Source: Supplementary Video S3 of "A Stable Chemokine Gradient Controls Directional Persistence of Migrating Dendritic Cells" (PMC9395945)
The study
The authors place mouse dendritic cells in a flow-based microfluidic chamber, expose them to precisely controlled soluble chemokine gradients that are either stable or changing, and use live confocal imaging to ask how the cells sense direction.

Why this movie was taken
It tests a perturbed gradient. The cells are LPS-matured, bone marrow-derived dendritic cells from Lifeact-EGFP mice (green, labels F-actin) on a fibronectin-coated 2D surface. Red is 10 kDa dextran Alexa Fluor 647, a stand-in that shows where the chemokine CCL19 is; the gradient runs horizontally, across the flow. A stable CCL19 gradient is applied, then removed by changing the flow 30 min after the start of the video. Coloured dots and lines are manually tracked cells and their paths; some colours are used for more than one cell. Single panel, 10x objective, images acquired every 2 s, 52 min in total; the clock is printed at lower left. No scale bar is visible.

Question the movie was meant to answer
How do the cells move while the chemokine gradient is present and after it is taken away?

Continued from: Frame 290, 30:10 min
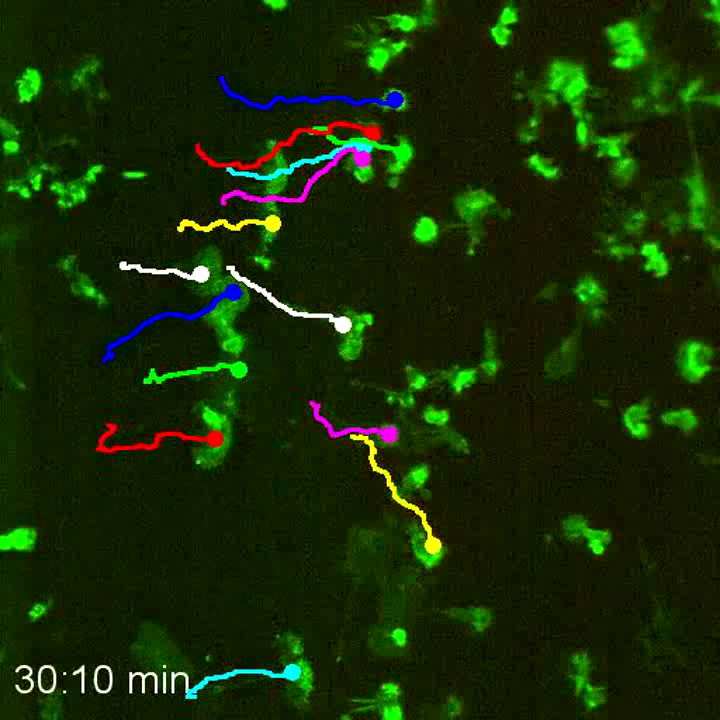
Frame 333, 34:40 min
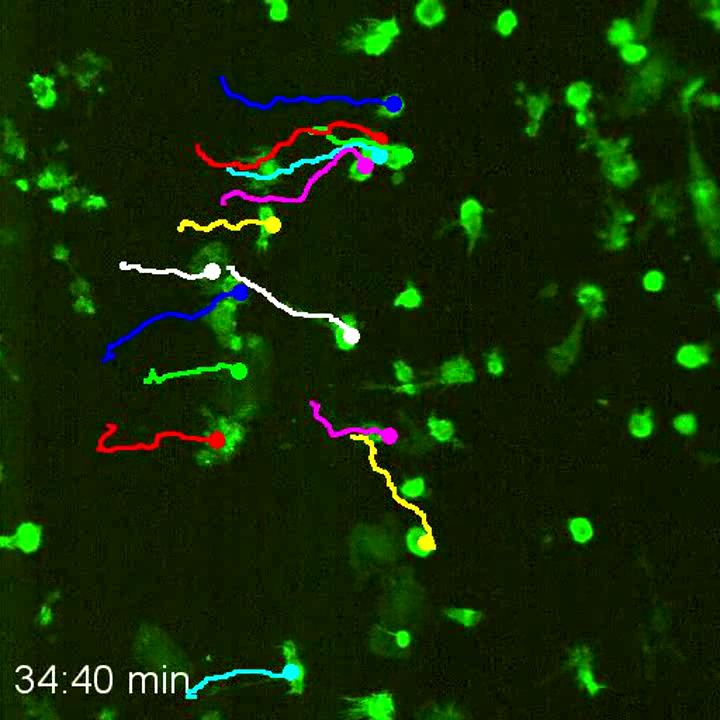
The dendritic cells lose directed migration quickly once CCL19 is withdrawn. Their average up-gradient advance falls to about half within the first minute and to less than a fifth in the second, so most tracked cells, including the most distant sharp-turner, are still by about 32:00. Three hold direction longer: one of the upper group, the cell whose two lobes spread across the gradient, and one of the neighbours farther back creep on until about 33:00 to 34:00. The cell that travelled along the flow axis backs up a little. Existing polarity therefore outlasts the signal by only a minute or two in most cells, as expected if signalling at the front decays once CCR7 loses its ligand.

Shape shows the same loss. The sharp-turner's smooth Lifeact-rich crescent breaks into a ragged, patchy edge by about 33:10, and the lowest tracked cell forms a crescent around 32:20, then loses it. In the former CCL19-rich region, many crescents and irregular cells become compact or round by about 32:00 to 33:00, probably as protrusions collapse and cortical myosin contraction takes over. The removal of CCL19 stimulation itself, rather than lost direction alone, may explain this.

Near 33:50 one rounded cell there slides along the flow axis and is gone within about 20 s, and soon after a cell from a clump drifts past and disappears: probably weakened adhesion and flow, not migration. Yet beside one stalled marker a thin front broadens, so protrusion has not stopped everywhere.

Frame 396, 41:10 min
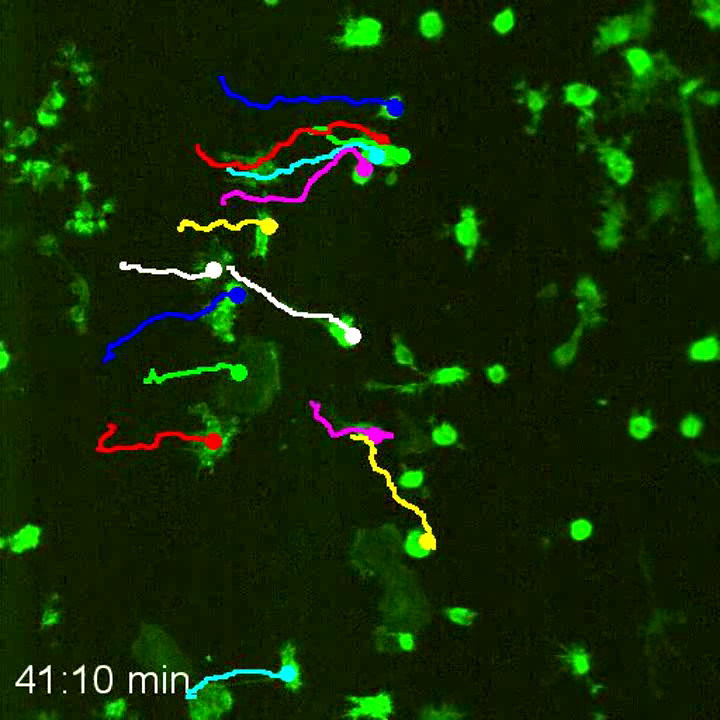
The dendritic cells have now stopped migrating, so the slight up-gradient creep just after withdrawal was short-lived persistence. Over six and a half minutes nearly every marker stays within a few steps of its place, with small displacements both ways. The clearest exception, the former transition cell that had repeatedly stalled, slips back down-gradient by about 38:00, probably as its body recoils or its front contracts.

Actin remodelling nevertheless continues. The sharp-turner becomes star-shaped, with protrusions on several sides, and the thin region beside the stalled slow starter develops a distinct rim while its marker stays put. Protrusion machinery therefore still works; what is missing is probably the CCR7 signal that makes one front dominate and couples it to rear retraction.

In the former CCL19-rich region, the cell that once carried a broad dome keeps a compact spindle body with a short tail and a few thin side processes, so here remodelling is modest. Two compact cells leave their places by about 35:30, after creeping the same way along the flow axis, probably because weakly attached round cells detached into the flow, while spread neighbours hold on.

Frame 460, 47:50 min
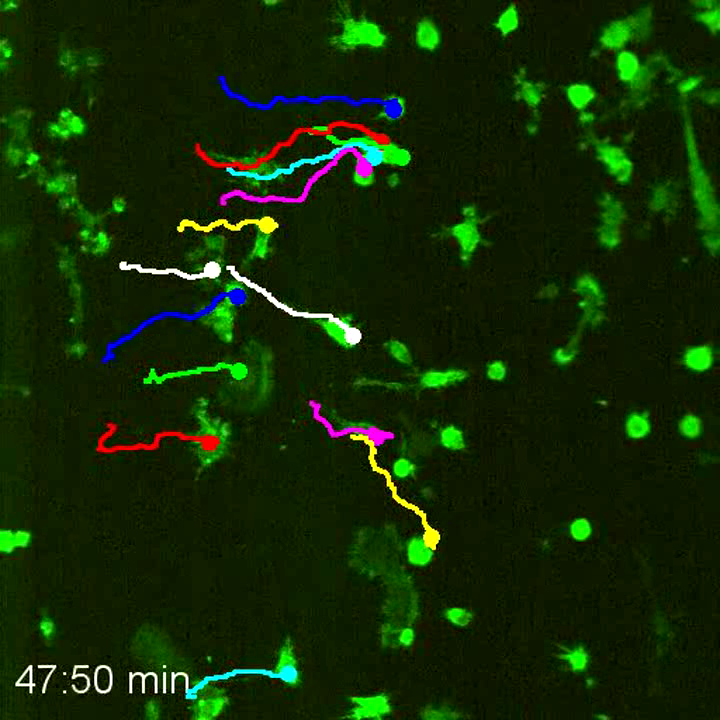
The dendritic cells remain arrested without CCL19, now almost 18 min after withdrawal. No tracked cell makes sustained progress, and several markers slip slightly down-gradient. The largest marker step, by the cell that formerly travelled along the flow axis, goes one way while its body shifts another, so it is not convincing migration.

Actin still turns over, but without a dominant front. The sharp-turner's star shape narrows into a ragged body lying along the flow axis, and in the former CCL19-rich region the spindle cell regrows thin processes on several sides. The thin region beside the slow starter pulls its chemokine-facing rim back a little by 44:30 and then holds, probably because contraction now slightly outweighs protrusion.

"Stopped" applies best to the tracked cells: some untracked, clumped cells at the chemokine-poor edge keep remodelling and creep, with a shared component along the flow axis. That could be random motility, pulling between neighbours or flow. Motility machinery therefore probably survives, with CCR7 guidance missing.

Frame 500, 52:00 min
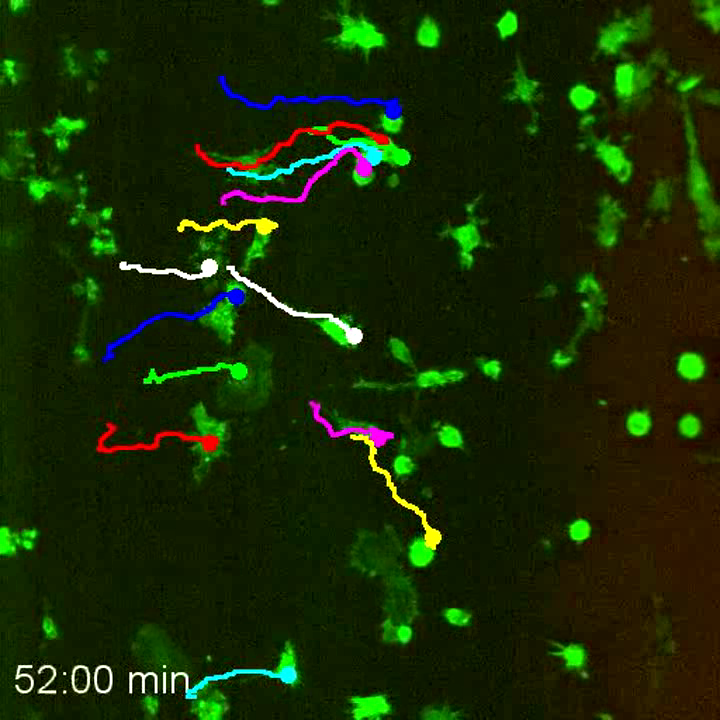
The tracked dendritic cells stay arrested to the end, about 22 min after withdrawal: their markers barely move, and one of the two neighbours behind the upper group slips slightly back. The topmost tracked cell's body emerges beside its marker along the flow axis by about 50:40, without up-gradient gain.

Lifeact still shows actin remodelling. The thin region beside the slow starter loses its distinct rim and becomes a diffuse patch, probably as its peripheral actin network disassembles. The sharp-turner's fine spikes give way to blunter lobes, and untracked clumped cells at the chemokine-poor edge keep reshaping and shifting. Loss of CCR7 guidance therefore fits better than a general motility failure, although reduced chemokine stimulation or declining cell health could contribute.

Only at 52:00, within the last 10 s, does dextran return along the far edge of the former CCL19-rich region, reaching nearly two thirds of its earlier level there, probably through another flow change. It remains far from the tracked cells and appears too late to test whether they can resume chemotaxis.

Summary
CCL19 makes mature dendritic cells motile and steers them through CCR7. In other work on dendritic cells, Gi and MAPK signalling carries direction while RhoA, or Rac and Cdc42, reshapes actin [PMC7174648]; one actin-rich front then probably grows while myosin retracts the rear. The movie shows only Lifeact-labelled actin, cell movement and dextran, so this pathway comes from other work.

From 0 to 30 min dextran held a gradient whose position crept only about one cell width toward the tracked cells. By 5 min several cells were moving up it; slower and farther cells joined by 11–14 min, and one far cell turned sharply to correct its course. All tracked cells had gained ground up-gradient by 24:10, with pauses, veers and individual speeds. Many formed crescents facing the chemokine.

Between 30:00 and 30:10 dextran fell by nearly nine tenths, and the last faint step vanished within about another 20 s. Cells kept their shapes at first; their up-gradient advance halved within a minute, most were still by about 32:00, and the last few stopped near 34:00. Fronts became ragged, star-shaped or round, yet actin kept remodelling until 52:00. Dextran returned at one edge only in the last 10 s.

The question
While the gradient is present, the tracked cells migrate toward CCL19, each correcting its own path. After removal, most lose directed migration within about two minutes, all within about four, and they stay near their last positions, without turning back or wandering far. The movie answers this clearly for the tracked cells: tracks lengthen up-gradient from 00:00 through 14:20, 24:10 and 30:10, but hardly change between 34:40 and 52:00. In another movie of the study (Video 2), with a lasting gradient, cells outside the chemokine band keep advancing between 30 and 60 min, so elapsed time alone does not explain the arrest.

It answers only partly why. Withdrawal removes the gradient and the chemokine together, so lost direction cannot be separated from lost stimulation. In other work, human dendritic cells hardly migrate without CCL19 but do move, less directly, in uniform CCL19 [PMC8033042], so lost stimulation probably contributes. Cells were chosen manually, some untracked cells still crept, and the stable-gradient movie is a different field.

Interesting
1. Cells moved up-gradient well outside visible dextran. CCR7 may detect very low CCL19, leading cells may relay a signal, or dextran may misreport CCL19, as it does in collagen [PMC9234131]. The movement is clear, its cause uncertain. Image labelled CCL19, measure response against distance, and compare CCR7-deficient cells mixed among wild-type cells.

2. Actin remodelling outlasted migration: the far cell that turned sharply became star-shaped while its marker stayed put. CCL19 may be needed to make one front dominate and couple it to the rear. I am confident of the arrest, moderately of this reading. Switch to uniform CCL19 instead of none, imaging Rac and myosin reporters, then restore the gradient to test viability.

3. In the former dextran-rich zone, many crescents and irregular cells became compact or round by about 33:00, and some round cells slid along the flow axis and left between 33:50 and 35:30. CCL19 may sustain spreading and integrin adhesion even where its gradient is shallow. Rounding is fairly clear; weakened adhesion is a guess, since a compact cell also slid along the flow axis before withdrawal. Image adhesion sites and measure detachment under controlled shear, with and without uniform CCL19.

